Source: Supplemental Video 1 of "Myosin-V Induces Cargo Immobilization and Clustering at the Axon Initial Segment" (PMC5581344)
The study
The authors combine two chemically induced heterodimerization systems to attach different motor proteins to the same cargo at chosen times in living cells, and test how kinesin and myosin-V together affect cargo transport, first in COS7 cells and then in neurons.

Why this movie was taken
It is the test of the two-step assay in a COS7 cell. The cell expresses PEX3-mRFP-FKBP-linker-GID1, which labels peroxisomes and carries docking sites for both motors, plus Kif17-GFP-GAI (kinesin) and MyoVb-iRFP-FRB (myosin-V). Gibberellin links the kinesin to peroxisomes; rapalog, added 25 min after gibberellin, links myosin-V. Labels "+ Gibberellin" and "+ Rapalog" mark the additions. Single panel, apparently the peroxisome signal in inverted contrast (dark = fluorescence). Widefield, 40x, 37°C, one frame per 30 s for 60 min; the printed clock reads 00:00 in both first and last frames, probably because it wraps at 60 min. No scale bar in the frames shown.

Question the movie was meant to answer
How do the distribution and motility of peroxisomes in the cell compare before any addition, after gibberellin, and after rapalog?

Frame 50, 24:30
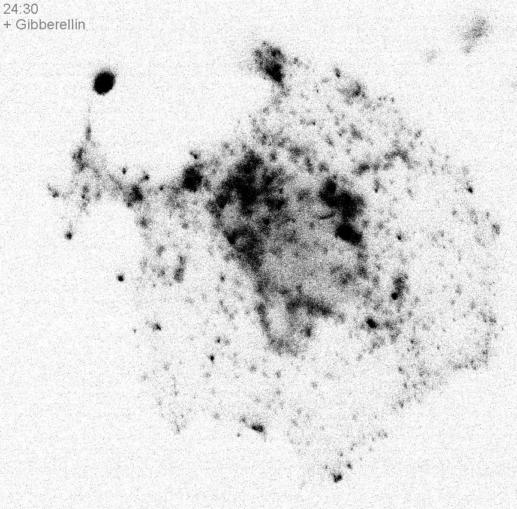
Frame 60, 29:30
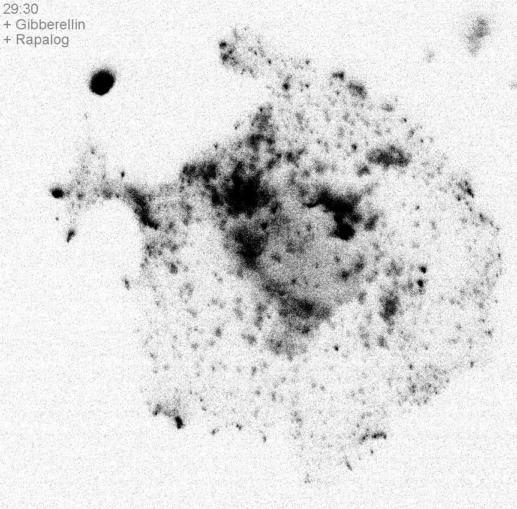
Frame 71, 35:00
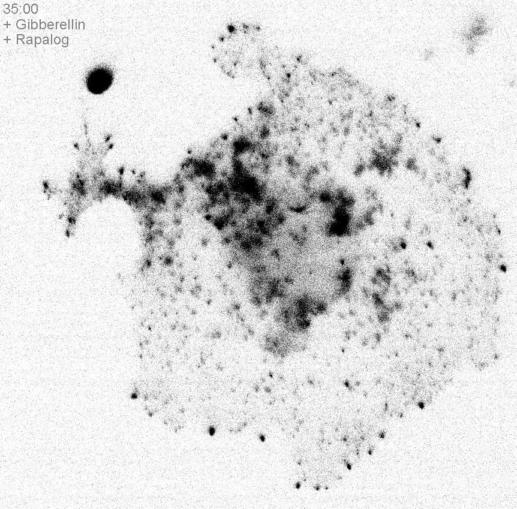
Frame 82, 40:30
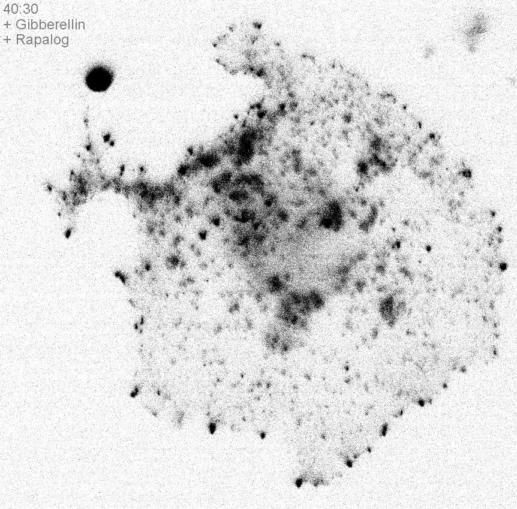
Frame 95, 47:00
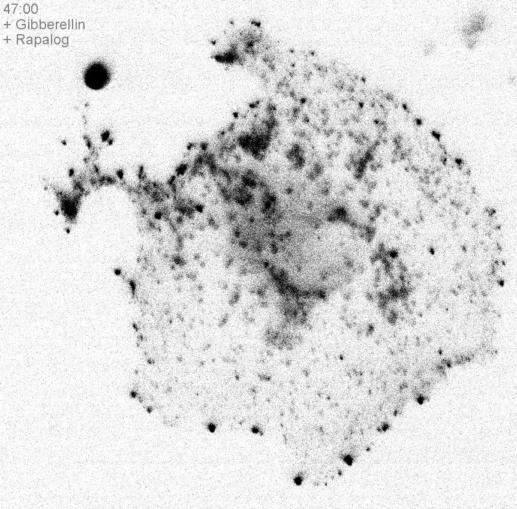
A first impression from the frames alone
After rapalog, peripheral peroxisomes stop moving but the perinuclear store keeps emptying at its earlier pace. Seen and measured in the notes: within two to three minutes of rapalog, puncta still in place after 30 s rise from about 20% to 50% at the margin and from about 15% to 35% in the outer cytoplasm. The perinuclear share keeps falling at about the kinesin-only pace until about 46:00. Known: Kif17 walks on microtubules and myosin-V on actin. Inference: MyoVb does not switch kinesin off. It may act as a local brake wherever actin is dense, including sparse actin well inside the edge. Slowing away from the cortex is the less expected part, because a simple picture of deliver-then-capture-at-the-cortex predicts slowing only at the edge. MyoVb could also link peroxisomes to actin-rich organelles or crosslink cargo.

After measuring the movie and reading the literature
Myosin slows peroxisomes while the cell centre keeps emptying
In this one cell, adding an actin motor to peroxisomes already pulled outward by a microtubule motor made those outside the cell centre sit still more often within about three minutes, yet the central store went on emptying at its earlier rate for another 15 minutes before the emptying stopped.

Peroxisomes in this COS7 cell were first given a kinesin and then, 25 minutes later, myosin-V. The first reader said peripheral peroxisomes then stop while the central store keeps emptying. In this one cell both parts hold, with limits. What causes it cannot be tested here: there is no actin or motor channel and no control movie, and 30-second frames hide departures and returns.

Slowing is real and abrupt. After jitter correction, puncta still in place after 30 s rise from 0.28 to 0.55 at the margin and from 0.23 to 0.43 in the outer cytoplasm, also at matched brightness. The step falls at 31-32 minutes and is at least three times any step in the gibberellin phase. Set against a simulated static cell, about 70% of the margin and 55% of the outer puncta behave as still, up from about 30% and 25%. Slowing is not only cortical: persistence is high at the edge, lowest 14-30 px inside it, and high again deeper in.

The store loses 0.75% of cell signal per minute before rapalog and 0.79% after, until about 45 minutes, then almost nothing. Its rate was declining under gibberellin, so 'the same pace' means no slowing rather than strict constancy. It is not shown to be exempt from braking: its pixel correlation rises a little, then reaches its pre-gibberellin level as emptying ends.

The best account is that myosin-V tethers cargo that still carries working kinesin, so movement falls while net loss continues because tethered cargo seldom returns. Transfer to the far cytoplasm, nearly stalled under kinesin alone, resumed around rapalog. In the neuron movie the soma also loses share faster after rapalog, then stops. Against this, both changes may begin slightly before rapalog, the neuron's axon shows no step at rapalog, and the paper's group R90 shows no extra spread. Late loading of the store with myosin-V, or exhaustion of the movable pool, could explain the stop.

The paper already holds the core. Figure 1E shows correlation rising after rapalog in 14 cells, not in 16 gibberellin-only cells, with the same outward spread in both; Figure 1D shows the central band fading after rapalog. Its Discussion says anchoring occurs wherever cargo meets actin-rich regions. New here is only the split by zone and the store-loss timing, in one cell. Kinesin against myosin-V competition is established; Kapitein 2013, probably the nearest paper, could not be opened.

Verdict: real, a modest refinement of the paper's own result. The useful test is fast imaging that counts departures and returns, with gibberellin-only cells alongside.

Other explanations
(a) Unequal loading: the dense store takes up myosin-V late, behaves as kinesin-only, and stops when loaded. For: store correlation reaches its pre-gibberellin level just as emptying stops. Against: none decisive; motor channels not shown. 0.35, compatible with the main account.
(b) The movable pool runs out at about 45 min. For: the gibberellin-only R90 also flattens late. Against: the stop is abrupt, and an exponential fitted to 10-29 min predicts slower loss than seen at 30-46 min, though its floor depends on the mask. 0.35.
(c) Brake in proportion to local actin (first reader). For: in neurons Rab3 clusters sit on actin patches, also in the somatodendritic compartment (Fig 4). Against: persistence here is not a simple function of edge distance; no actin channel. 0.5.
(d) Myosin-V itself carries peroxisomes outward on actin, as argued for melanosomes (PMC4131108). Not separable here. 0.2.
(e) Crosslinking or steric hindrance; the paper raises steric effects. 0.1.
(f) Addition, focus, jitter or display artefact. Against: static debris correlation unchanged, jitter corrected two ways, the step lasts 30 min. 0.03.
(g) Crowding with time. Against: the paper's 16 gibberellin-only cells stay mobile. 0.03 for the abrupt step.

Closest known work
Nearest opened: PMC5581344 (source): same cell, same arrest and same continued spread, for whole cells. Left as new: only the split by zone, the unchanged store-loss rate and its stop at about 45 min, in one cell.
PMC7112953 (opened, passages): kinesin-1 against myosin-V in the fly oocyte, including a rapalog-joined pair. Same: local track balance decides the winner. Differs: localisation, not motility over time; no internal store.
PMC4131108 (opened, passages): myosin-Va and dynamic actin drive outward melanosome transport; describes and argues against the cooperative-capture (tether) model that the retention reading resembles.
Not opened: Kapitein et al. 2013, Curr Biol, 'Myosin-V opposes microtubule-based cargo transport and drives directional motility on cortical actin' (title from a check's reference list), not found by search. The source says it showed attenuation of kinesin-propelled cargo in COS7 cells. Probably the true nearest; whether it splits zones is unknown to me. PMC6669925 (listing only): actin patches position dendritic lysosomes.

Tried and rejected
First persistence run had the jitter sign reversed and produced false drops; corrected in a check. First static ceiling used too little noise; replaced in a check. Withdrawn: 'about half still relocate' (ignored the ceiling) and 'the neuron's axon steadies at once with rapalog' (it steadied before rapalog). Binary overlap at one threshold is too blunt: 0.63 to 0.72 outside the store, above 0.9 inside, and about 0.8 throughout for the whole cell, so it does not show the arrest. Exponential extrapolation of store loss used only as a guide. Sector analysis uneven; no angular claim. A persistence gradient falling steadily from the edge was looked for and not found.

